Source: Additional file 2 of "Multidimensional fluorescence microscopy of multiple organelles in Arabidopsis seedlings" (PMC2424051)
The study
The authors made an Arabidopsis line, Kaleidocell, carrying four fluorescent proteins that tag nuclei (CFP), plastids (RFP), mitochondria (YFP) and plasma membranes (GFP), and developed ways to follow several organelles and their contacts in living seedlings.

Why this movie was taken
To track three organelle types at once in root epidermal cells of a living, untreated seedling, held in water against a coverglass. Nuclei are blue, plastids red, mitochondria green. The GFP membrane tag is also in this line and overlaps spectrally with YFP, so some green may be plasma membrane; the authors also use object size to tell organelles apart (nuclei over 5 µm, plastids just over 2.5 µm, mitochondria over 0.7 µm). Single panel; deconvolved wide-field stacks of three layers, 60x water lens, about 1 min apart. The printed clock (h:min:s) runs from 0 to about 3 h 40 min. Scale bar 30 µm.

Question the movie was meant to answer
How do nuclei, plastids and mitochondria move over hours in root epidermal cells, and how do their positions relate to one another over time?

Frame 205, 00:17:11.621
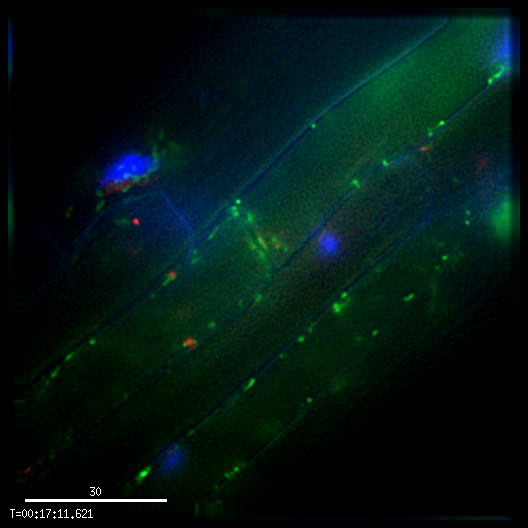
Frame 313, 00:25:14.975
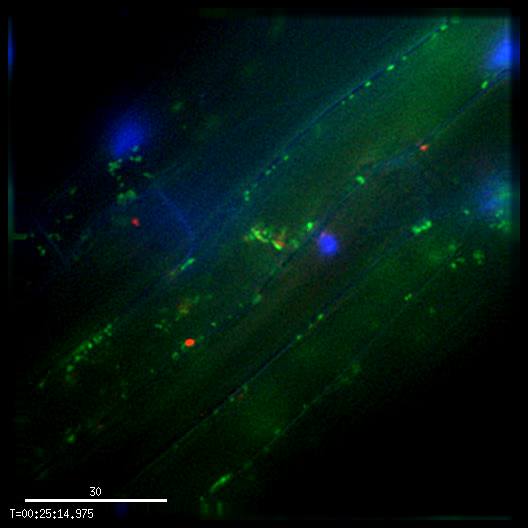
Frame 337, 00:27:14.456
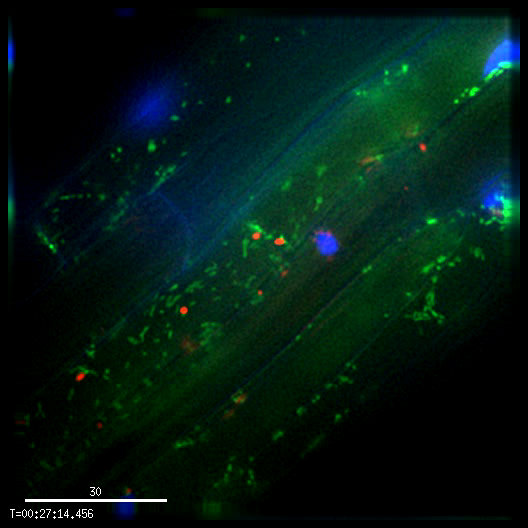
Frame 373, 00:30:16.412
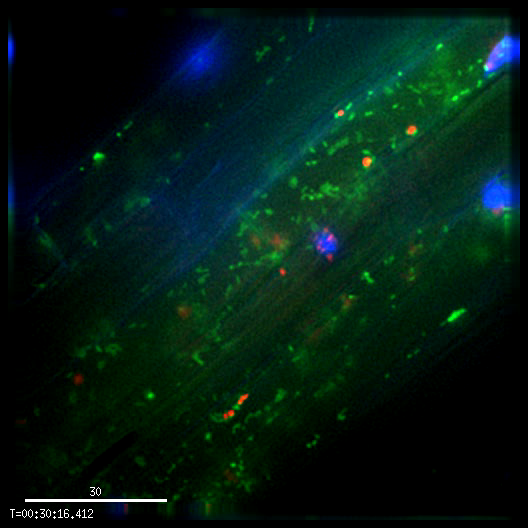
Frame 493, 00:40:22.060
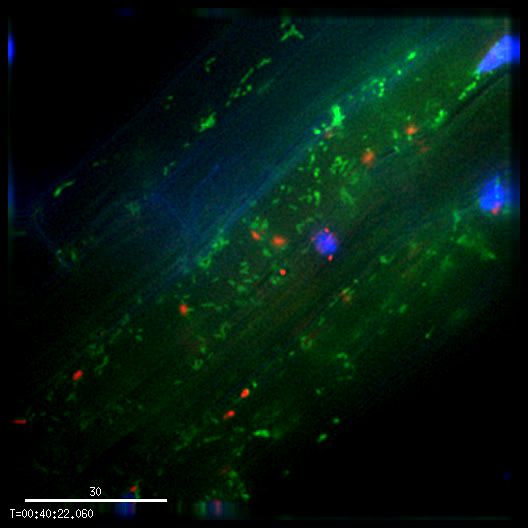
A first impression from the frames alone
One cell keeps its whole visible contents nearly arrested for over 3 h beside cells with active transport. Frames: the round nucleus stays put (except about 2 µm near 3:12), its rim plastids stay with it, and the isolated wall plastid stays within about a micrometre. No moving mitochondria are seen in this file, although both flanking files teem with them. The nucleus is small and round, not a 12-18 µm spindle, and its rim plastids look smaller than those around the migrating nuclei. Established: Arabidopsis epidermal files alternate hair and non-hair identity, with different cytoplasm and ploidy. Inference: the cell may be a different cell type, have low actin-myosin activity, lie partly in a deeper layer, or be injured. Retained nuclear and plastid markers argue against complete lysis.

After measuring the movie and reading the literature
A nearly silent root cell among busy neighbours
In one root cell a small roundish nucleus barely moves for over three hours and almost no mitochondria can be detected, as in a second cell file nearby; the original paper already marked this nucleus as stalled, and an injured cell or a cytoplasm outside the imaged layers are both possible.

The deciding tests are missing: no viability dye, no cell-type marker and no full-depth stack exist for this root. Death, identity and depth are therefore inference.

What is seen concerns one cell. Between the central file and the lower outer files, a small roundish nucleus has a median step of about 0.05 um over 200 time points. Almost all its 2.0 um of net displacement is one slide near 3:12, while the walls stay within about a pixel. Its aspect ratio is 1.30 against 1.74-2.64 for four other nuclei, while its area overlaps two of them. Its rim plastids are a third to a quarter of the area of those elsewhere. Stalling itself is not special: the upper-right nucleus, in the busy central file, ended 0.8 um from its start, though it jittered more.

The first reader described arrested contents. In fact mitochondria are hardly detected there. Two of six files are nearly empty: 0.64 spots per 1000 um2 in this one and 0.12 in the second file, against 12-37 in the other four. This file has no spot at 164 of 200 time points, and its green changes look like camera noise. Bright mitochondria pasted in are recovered, but mitochondria both dim and blurred are not distinguishable. Against complete absence, faint green spots appear in seven early time points, and green beside the nucleus, not fully explained by colour bleed-through, remains at 48 of 200. The 'isolated wall plastid' lies beyond the cell's end wall, and equally still plastids occur in the active file.

An injured or dying cell is the best single account, about even odds. Confocal views of another root show mitochondria in every file, which speaks against a normal hair/non-hair difference. Cytoplasm outside three layers 0.47 um apart is the main rival, about 30%. Retained markers and the late slide count against death, and a dye study saw no random dead cells in wild-type root epidermis.

The source paper already circles this nucleus as stalled, gives 4 um travel in 70 min, and suggests growth status. Its Figure 6D shows the blank bands without comment. What is left as new is small: the paper's marked stalled nucleus sits in a nearly mitochondria-empty file, so it says little about whether mitochondria pause with nuclei. I score it low.

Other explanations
1. Cytoplasm mostly outside the three imaged layers (0.47 um spacing): about 30%, raised. FOR: thin stack; more green spots in this file at one focal state (4.8 against 0.08/1000 um2 in frames 421-2240); injected mitochondria that are both dim and blurred are missed. AGAINST: nucleus and rim plastids are sharp in the same layers; with rim plastids sharpest (top quarter, 50 time points) the inner band still has only 1.04 against 43.0 in the central file. Needs a full-depth stack; none exists for this root.
2. Normal hair/non-hair difference: about 10%. FOR: near-empty files 2 and 4 alternate with files 1, 3, 5. AGAINST: files 5 and 6 are adjacent and both active; Figure 4, Figure 5 and S1 show all files populated. No identity marker.
3. Loss of the YFP reporter in a living quiet cell: about 7%. AGAINST: CFP and YFP cassettes are in tandem and CFP remains; does not explain the nucleus.
4. Actin-myosin failure in a living cell: about 3%. Predicts still, visible mitochondria, which are not seen.

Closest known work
Nearest: PMC2424051, the source (opened): same nucleus and plastid stall plotted, empty 6D visible. Left as new: only the count that 2 of 6 files have almost no detectable mitochondria, and that the stalled example is one of them. PMC2442066 (opened, passages): single non-viable cells, from dissection damage in embryos or mutant trn root epidermis, among living cells, shown with dye; against my reading, its wild-type roots had staining only at the end of the lateral root cap. PMC3266644 (opened, passages): dying root hairs and cultured cells recognised by retracted, condensed cytoplasm without FDA; such retraction is not shown here. PMC13596882 (opened, passages): nuclear migration in root-hair precursors; a developmental question, with no non-hair motility comparison in the passages read. PMC3953408 (not opened): mitochondria on actin in root hairs.

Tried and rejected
Duplicate frames as the cause of stillness (unique frames kept). Stage drift for the slide. Simple dimness as the cause of emptiness (injection), though dim plus blurred is not excluded. Frames 1-191 as another focal plane of the same file (different field or focus; registration unreliable). Wall plastid as part of this cell. Bleed-through as the full explanation of green at the nucleus: it failed (median R2 0.20). My earlier claims of 'no mitochondria at all' and of the smallest nucleus by area are withdrawn or narrowed. Eight literature searches surfaced no report of file-by-file mitochondrial absence in root epidermis.

